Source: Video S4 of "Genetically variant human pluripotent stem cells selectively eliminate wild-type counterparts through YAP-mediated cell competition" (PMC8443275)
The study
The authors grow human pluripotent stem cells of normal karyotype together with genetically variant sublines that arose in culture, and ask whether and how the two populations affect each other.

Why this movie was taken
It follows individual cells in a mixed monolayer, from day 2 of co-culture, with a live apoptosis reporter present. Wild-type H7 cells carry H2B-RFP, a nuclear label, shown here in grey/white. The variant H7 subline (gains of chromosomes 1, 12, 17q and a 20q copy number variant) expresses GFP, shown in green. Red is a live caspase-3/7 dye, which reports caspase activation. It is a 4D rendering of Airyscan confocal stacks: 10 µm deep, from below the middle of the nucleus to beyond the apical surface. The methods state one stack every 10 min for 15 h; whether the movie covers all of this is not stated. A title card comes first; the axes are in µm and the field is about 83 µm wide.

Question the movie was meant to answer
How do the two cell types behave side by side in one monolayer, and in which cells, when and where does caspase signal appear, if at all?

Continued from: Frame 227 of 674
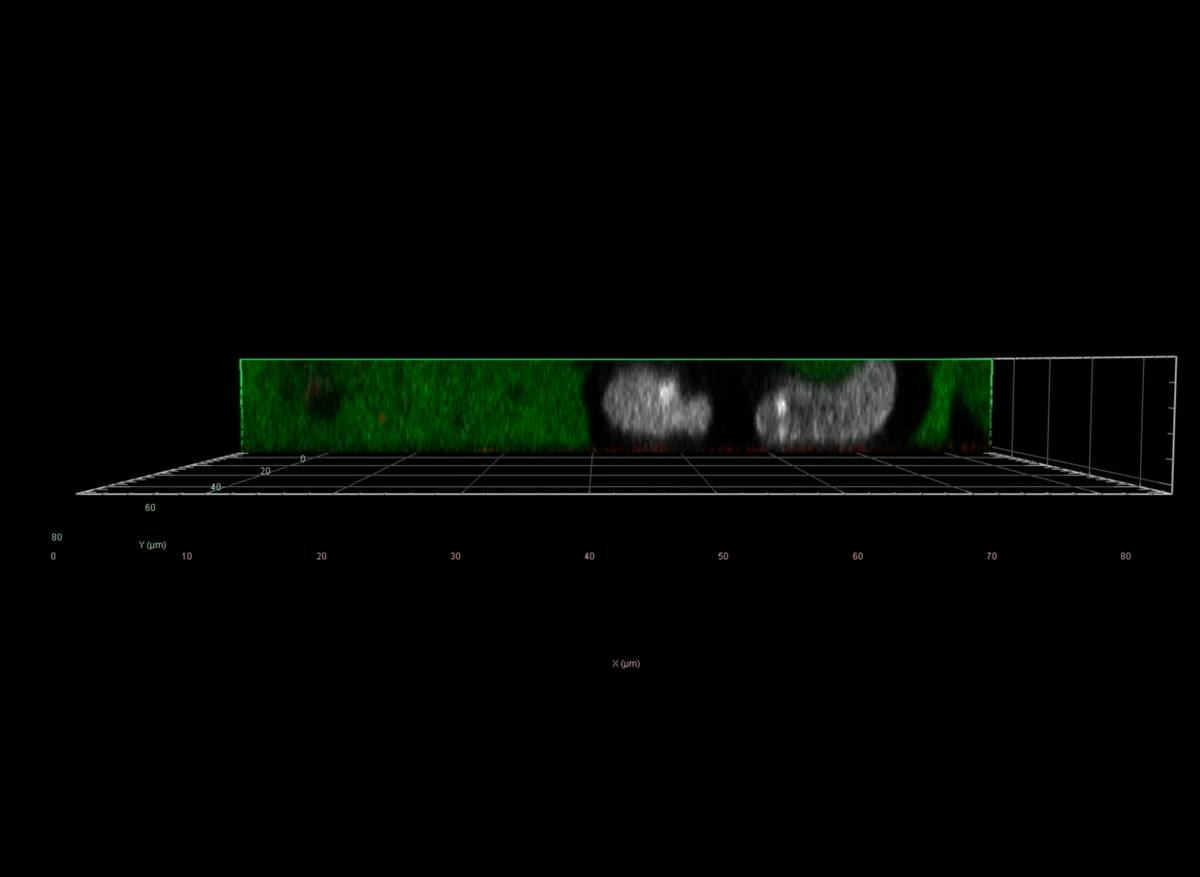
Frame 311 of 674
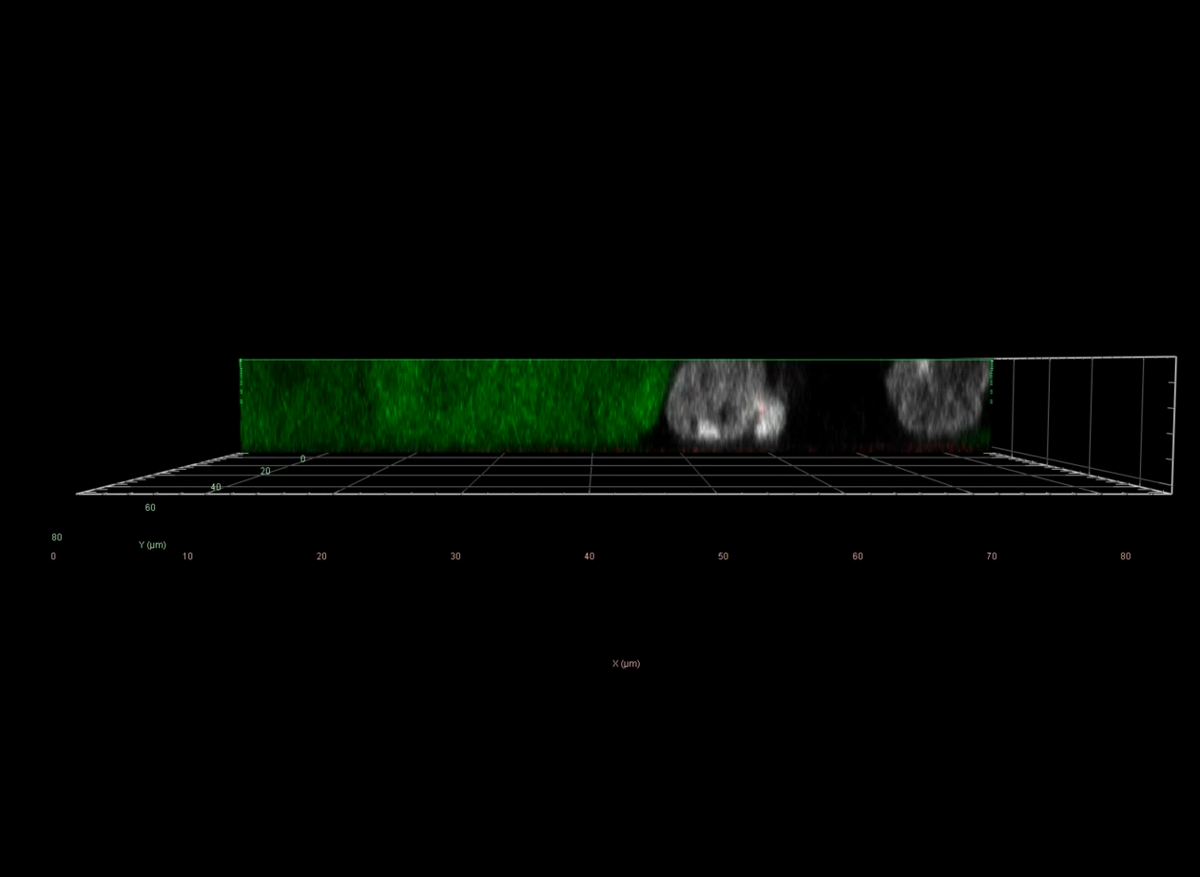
Dense wild-type chromatin sits beside a surviving neighbour for hours with only a trace of caspase-3/7 signal. The cut now stays put, so changes in this slice reflect time: 26 image steps, about 4.3 h. A compact H2B body without clear signal is then seen as bright clumps and later as a dimmer, speckled mass, its caspase signal less than a tenth of that on a small caspase-positive fragment that passes through the slice. That fits apoptotic condensation with weak or late caspase activity, although a body drifting into the slice could look the same. The mass stays against its neighbour inside the layer, not visibly extruded.

The variant border moves about 9 µm, but this is not simple closure. The adjoining wild-type nucleus moves about 7 µm and the farther one about 14 µm in the same direction, GFP on the far side recedes, and the GFP-free stretch stays about 36 µm wide. The tissue therefore seems to slide through this plane, by collective movement or drift, rather than the variants gaining ground. The GFP dent in the farther nucleus is gone after one step, so it was transient or left the slice, which weakens the case for sustained pressing there.

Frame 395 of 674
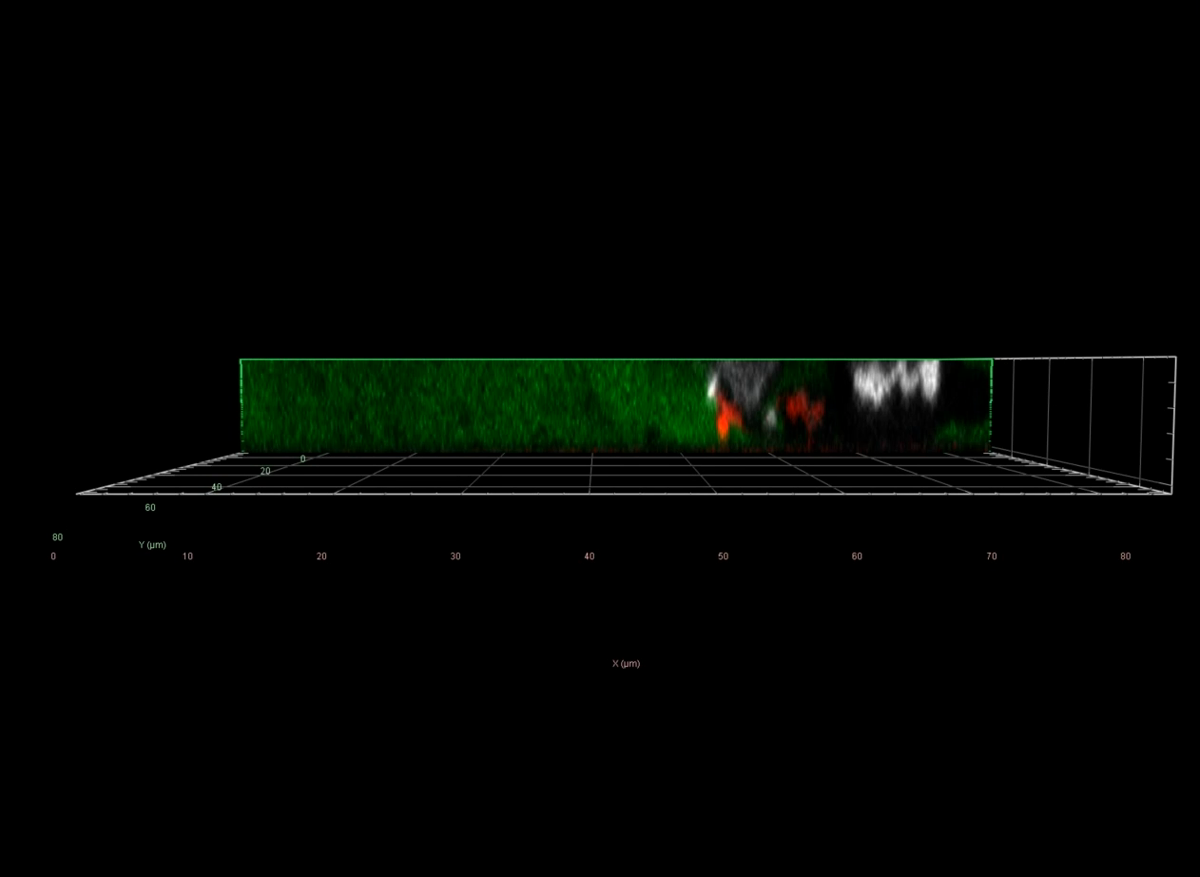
The wild-type nucleus at the border probably collapses, and variants move into its place within about 20 min. For most of this interval (25 image steps, about 4.2 h) the variant border draws back about 3 µm. Then the nucleus, smooth until now, brightens and shrinks; one step later bright, jagged chromatin with a hollow and small beads beneath stands there, and one step after that GFP reaches 8–12 µm farther through the middle and far side of the layer. This order fits variants filling space that a dying cell gives up better than variants crushing it. The bright rim left at the border is probably the collapsed nucleus and the dim wedge beside it a neighbour, although nuclei entering the slice could mimic this.

Strong caspase-3/7 signal appears directly under the rim at that same last step, and in a second body where a dense H2B body had shown almost none one step earlier. The older dense body hollows with only a trace of signal and is gone about an hour before, so it is an unlikely source. An H2B- and caspase-positive fragment also sat in the border gap for about 40 min.

The far wild-type nucleus gave way to bright, jagged, caspase-negative chromatin in a broad dark cell for at least 50 min, probably mitotic, though early fragmentation is possible. If so, its position near the cut face sits awkwardly with my basal reading, since mitotic cells in many epithelia round up apically.

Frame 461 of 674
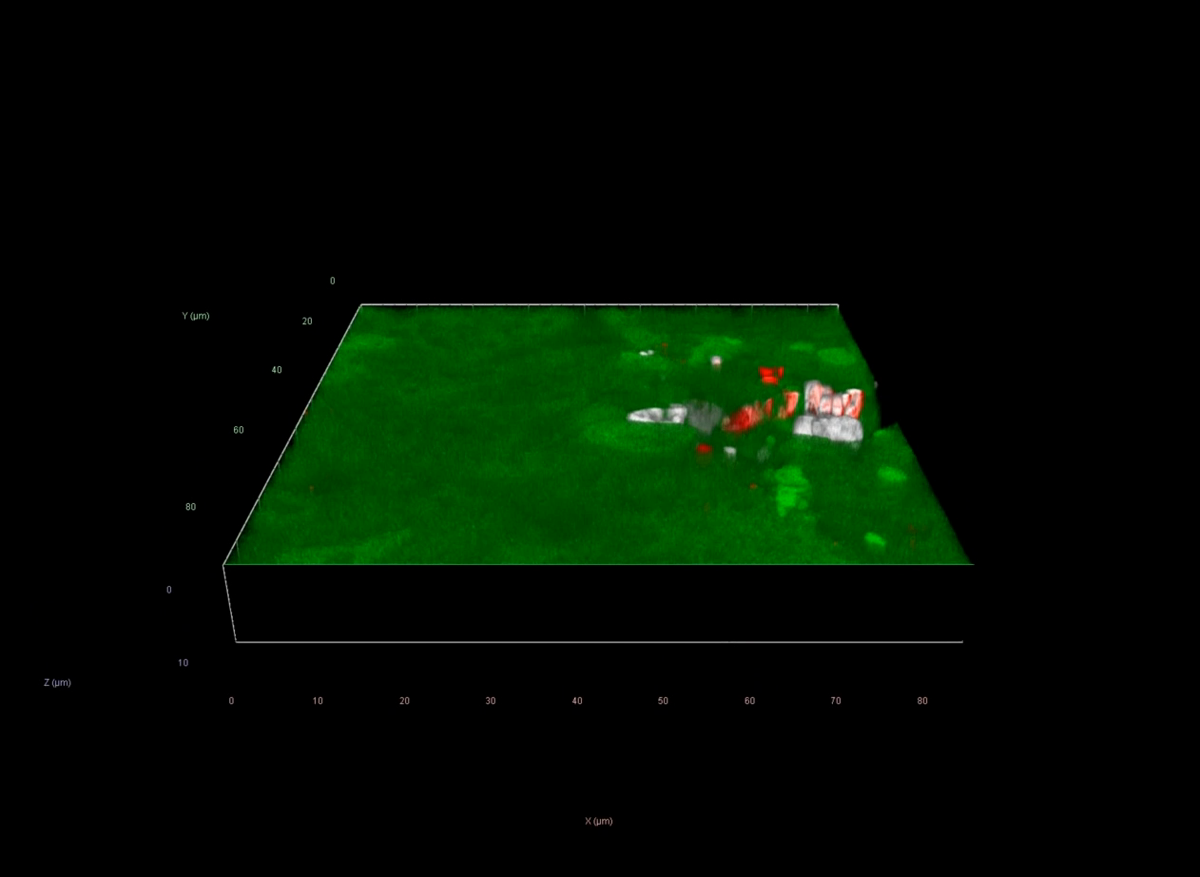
The wild-type island has dwindled to a thin chain of cells, some dying, with variants occupying almost all the ground around it. Time advances only three more steps, about 30 min, before the cut moves toward the viewer and the full volume returns, so the later successive sections show position rather than time.

In those steps the bright H2B rim on the variant side of the dim wedge widens into lobed chromatin, and GFP draws back 3–4 µm near the cut face while it holds its ground deeper in the layer. The lobed chromatin is probably the collapsed border nucleus coming more fully into the slice, so the variants' gain there is only partly reversed. Small H2B beads, some overlapping caspase-3/7 signal, lie low beneath these nuclei, on what is probably the apical side, where they could be on their way out of the layer.

In the chain, a caspase-positive mass separates the dim nucleus from two adjacent bright chromatin masses. One of these stands where I saw probable mitosis and has now stayed condensed for about 80 min; the other overlaps caspase signal. They could be sisters or neighbours. Large caspase-positive bodies without H2B sit within the GFP sheet, consistent with retention or engulfment, but their origin is unknown.

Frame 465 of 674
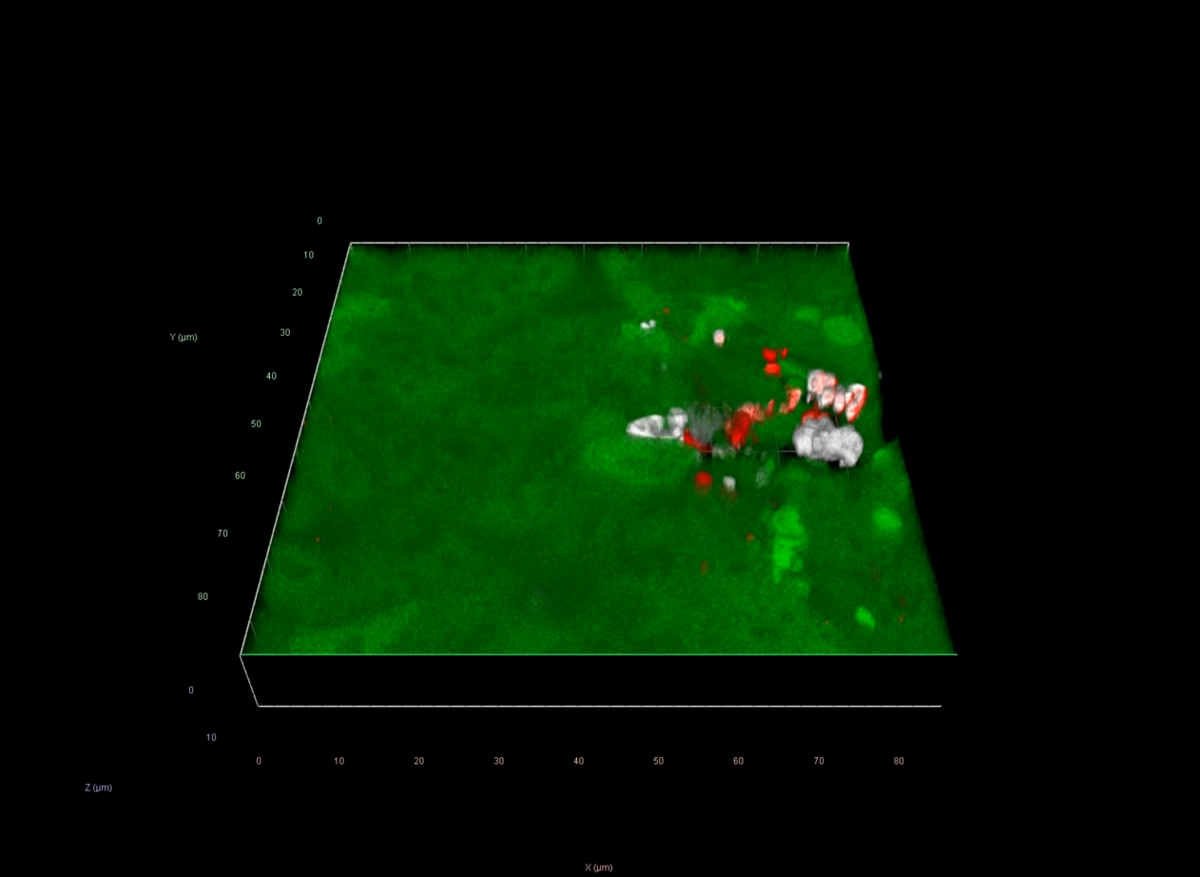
The cells are probably still at one time point while the view tilts back over the sheet, so no new death or variant advance can be read here; what becomes clearer is the fate of the cells left in the chain.

The caspase-positive half of the bright chromatin pair resolves into several separate, dense H2B lumps with signal on and around them, as expected of a nucleus broken up in apoptosis. Its neighbour remains one larger, lobed, H2B-rich mass without clear caspase-3/7 signal of its own, though caspase-positive material lies in the narrow gap between them. This makes my sister-cell suggestion less likely for the pair, though death soon after division remains possible.

A trail of mixed H2B and caspase-positive fragments links this site to the dim nucleus. Beyond it, the narrow, tapered wild-type nucleus lies along a broad, oval GFP-bright variant. It stands where the border nucleus seemed to condense in section less than an hour earlier, so its dense, narrow shape may be collapse already under way rather than flattening by the variant. It shows little caspase signal in this view.

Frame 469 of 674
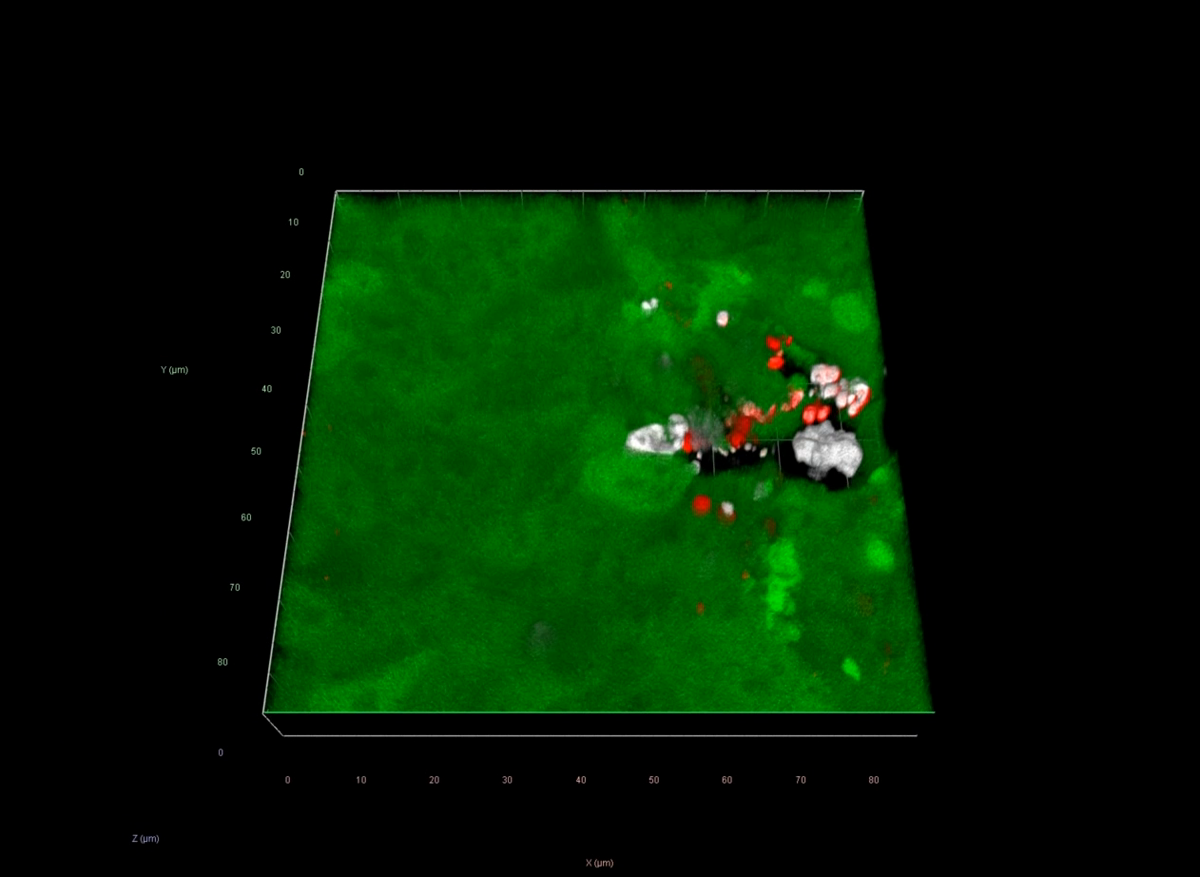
The cells are probably still at one time point, with no new death, division or variant advance, but the near face-on view shows that variants have not closed over the whole wild-type island. A GFP-free gap several micrometres wide runs from the dim nucleus to the large bright chromatin mass, apparently through the full imaged depth, since the reference grid shows through it. My earlier picture of variants filling almost all the ground was therefore overstated by the slanted view. The gap could be unlabelled wild-type cytoplasm or space left by dead cells; small H2B beads along it make the second plausible.

The large mass is lobed and compact within a dark margin, and the two caspase-positive bodies beside it now stand clear of it. That cell is thus probably alive, possibly in early mitosis, next to a dying neighbour. A faint H2B smudge deep in variant territory may be a wild-type remnant covered by variants, though its identity is uncertain.

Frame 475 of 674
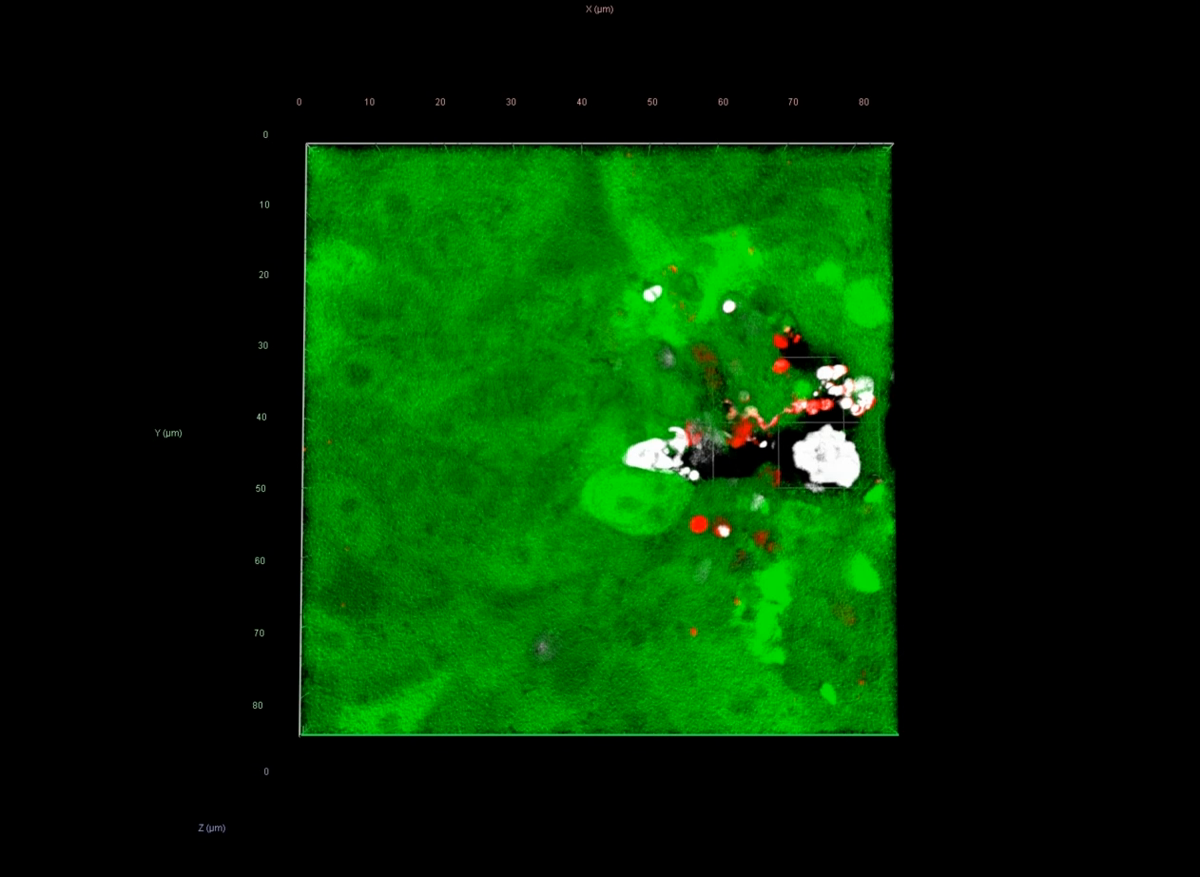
The cells are probably still at one time point as the view comes face-on, and the brighter H2B and GFP come with that view. The large wild-type chromatin mass now shows a scalloped outline and a dimmer centre, without caspase-3/7 signal. It resembles the rosette seen at the start, so early mitosis is more likely, although its dying neighbour is only a few micrometres away.

The narrow wild-type nucleus is ragged at its end facing the gap, with H2B beads and caspase-positive material beside it, so it is probably starting to fragment there. A thin, beaded caspase-positive strand runs from this debris along the variant border to the broken-up nucleus, perhaps a drawn-out remnant of a dying cell. The oval GFP body beside the narrow nucleus contains small dark spots, probably nucleoli, so it may be a variant's nucleus rather than a whole cell. An H2B bead within a caspase-positive body in variant territory fits a retained or engulfed wild-type fragment.

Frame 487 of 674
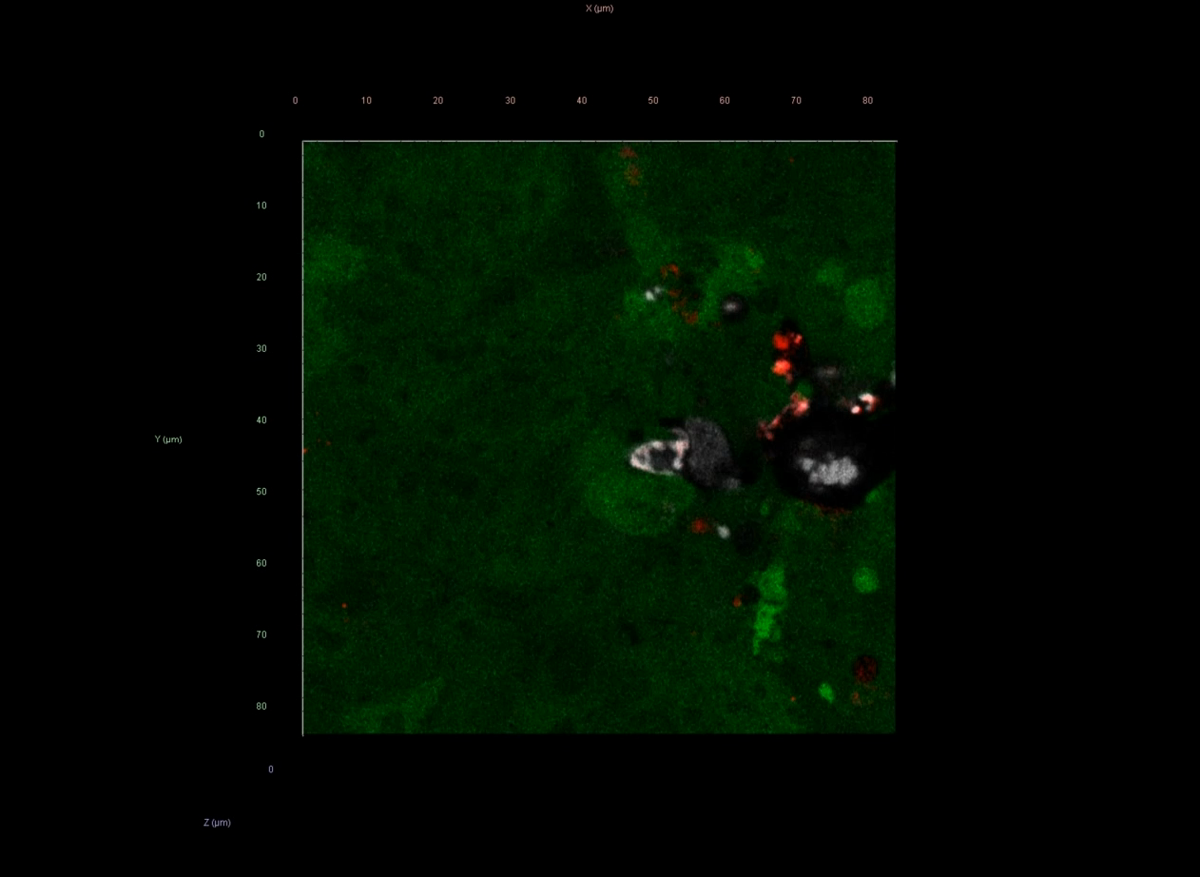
The large wild-type cell beside the apoptotic debris is most likely in mitosis. What is probably one optical section at about the same time point shows a compact, irregular chromatin mass centred in a round, dark cell roughly 13 µm across. That strengthens the mitotic reading: the cell appears to have rounded up, as entry into mitosis usually requires, despite its variant neighbours. It has no clear caspase-3/7 signal of its own, though caspase-positive fragments line its border. Much of the gap I described is therefore probably this cell's unlabelled cytoplasm.

The narrow wild-type nucleus is a hollow shell with bright H2B at its rim, pressed against a smooth, dimmer, evenly textured nucleus. Chromatin at the rim fits early apoptosis, and its slightly caspase-tinged edge makes that likelier. The dim nucleus looks intact, so I was wrong to treat the whole cluster as fragmenting.

An H2B bead in variant territory sits in its own small GFP-free pocket, as expected of an engulfed remnant, though a gap between cells could look the same.

